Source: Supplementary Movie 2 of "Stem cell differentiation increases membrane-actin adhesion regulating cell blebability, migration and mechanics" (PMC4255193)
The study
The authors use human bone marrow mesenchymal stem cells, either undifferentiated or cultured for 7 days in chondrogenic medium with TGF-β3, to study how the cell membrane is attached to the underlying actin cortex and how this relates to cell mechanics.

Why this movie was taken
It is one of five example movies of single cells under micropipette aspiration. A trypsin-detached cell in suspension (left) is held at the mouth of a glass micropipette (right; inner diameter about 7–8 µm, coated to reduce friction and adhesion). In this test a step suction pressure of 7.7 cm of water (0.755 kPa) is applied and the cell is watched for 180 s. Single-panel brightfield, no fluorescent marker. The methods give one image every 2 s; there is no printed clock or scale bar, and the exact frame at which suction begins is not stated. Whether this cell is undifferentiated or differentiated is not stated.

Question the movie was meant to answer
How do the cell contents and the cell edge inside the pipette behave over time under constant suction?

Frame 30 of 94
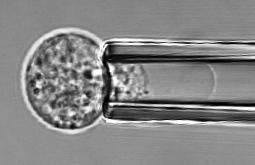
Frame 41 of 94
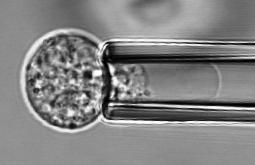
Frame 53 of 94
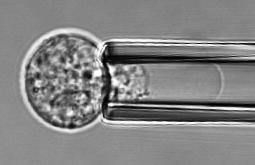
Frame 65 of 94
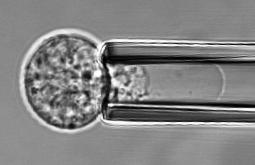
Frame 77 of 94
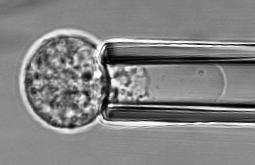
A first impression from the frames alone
Leaked granules spread faster than the estimated diffusion allows. Seen: granules are near the arc at frame 56, and by frames 59-64 some lie about 5-7 µm beyond it. The notes estimate D of 0.1-0.2 µm²/s for a later, slower granule, which gives an axial spread of only about 1.1-1.5 µm in 6 s. The front's creep implies negligible bulk flow. Inference: either the first granules are much smaller and more mobile, they entered earlier out of focus, or a brief local jet through a gap carried them, with return flow elsewhere.

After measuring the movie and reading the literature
Bleb granule's apparent sprint: its arrival went unseen
In one aspirated stem cell, a granule does show up about 5–7 micrometres inside the clear bleb seconds after others are seen at its base, but every granule that could be followed moved randomly at an ordinary rate, so the apparent sprint most likely comes from not having seen this granule arrive earlier, out of focus.

When suction pulls membrane off the cortex, a clear bleb forms ahead of an arc left by the old cortex. Small granules later appear in it. The first reader saw some 5–7 µm out only seconds after others were at the arc, and asked whether diffusion could do this.

The test that would decide, imaging the entry with fast z-scanning, cannot be run on this file. What can be said concerns one granule, A, of six hand-linked tracks in one cell; the four other movies give no comparable case.

Seen: A first appears at frame 58, 5.5 µm beyond the arc, and stays 5–7 µm out to frame 65; B leaves the arc visibly and reaches 5 µm by frames 64–65. A is far above noise (z 12). No granule is seen crossing to A's position. Fifty-nine steps give D of 0.21 µm²/s (0.15–0.28) and drift of +0.13±0.12 µm per step, and the front barely moves. If A had started at the arc at frame 56, diffusion would indeed fail (p 2e-5 to 1e-3). But that start is assumed.

Most likely A came in earlier, out of focus. Pasting A's own image into quiet frames shows that an in-focus A is always found, while an A as blurred as at frame 61 is found 7% of the time. Something was already beyond the arc at frame 51, and axial distance from there is compatible with diffusion (p about 0.1). In a simulated tube 5–9% of granules at D 0.3 are first seen this far out, 2–4% at D 0.15.

Against this: requiring that the frame-51 spot be A, hidden through frames 53–57 and sharp at exactly frame 58, gives only 0.001–0.005. Some of that is the exact timing demanded after the fact, but that specific route is not favoured. B drifts outward slightly more than a diffusion null (p 0.04–0.09). Linking by eye favours short steps, so D may be low, and half of A's points are below z 5. A short jet carrying one granule therefore cannot be excluded, though no followed granule shows one. Cause and time of A's entry are untested.

The paper, read in full with Figs 1, 3, 4 and S4–S6, does not discuss granule motion. Random motion of particles in blebs is already published for quantum dots. What remains is a rough diffusion value from one cell: ordinary.

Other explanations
1. Brief jet through a gap in the arc with return flow (about 18%). For: A appears in one frame; B's outward bias (2 SE; diffusion null p 0.04–0.09); the low joint probability of the hidden f51 route. Against: no followed granule jumps, B moves about 0.5 µm at f57–58, front moves 0.04 µm, no return track. A sub-2-s jet carrying one granule would leave no other trace here: untested.
2. A is much smaller and faster, D of a few µm²/s (about 5%). For: A and F have the highest one-step D. Against: A's D once visible is 0.27 from 9 steps, though hand linking would miss larger jumps.
3. Ordinary diffusion from the arc starting at f56 (about 2%): p 2e-5 to 1e-3 for D 0.21–0.35 to reach A's position by f58. The reader's arithmetic on this case is right.
4. False linking, or A arriving from another entry point or detaching from the bleb wall above or below focus (about 8%): not tested; the upper-wall spot at f57 would need 4.25 µm in 2 s (p 2e-5 at D 0.21).
5. Debris outside the cell (about 2%): granules stay between arc and front to the end of the movie.

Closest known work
Nearest, opened (passages): PMC7817837 – quantum dots tracked in blebs of DLD1 cells move by random diffusion, faster in expanding than in retracting blebs. Same: diffusive particle motion in fluid bleb cytoplasm. Different: injected nanoparticles, 50 Hz, spontaneous blebs. Left as new: only a rough D (0.21 µm²/s, 59 steps, one cell) for visible native granules in one suction-induced bleb; not a new principle. PMC4769141 (keyword query only, a check, 'granule' not found) and PMC3989058 (keyword query only, a check, 'organelle' not found): since the same kind of query failed on the source paper, these are not evidence of absence. PMC10027447 (not opened; listing): diffusion differs widely between cytoplasmic particles.

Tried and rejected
Fully automatic linking: too noisy near walls and front, so tracks are by eye with centroid refinement. Link of the f57 upper-wall spot to A: rejected on distance. Using the f51 spot as A: tested by conditional simulation, joint probability 0.001–0.005, so kept only as evidence that something was beyond the arc before f54. Faint rings at f30, f35, f43, f47: not used, since f43–57 spot counts do not clearly exceed control. Excess at f26–35: moving front edge. Long-lag MSD of A and F saturates on few points: no claim. Calling the effect an artefact or calling pure hidden diffusion proven: withdrawn after a check.

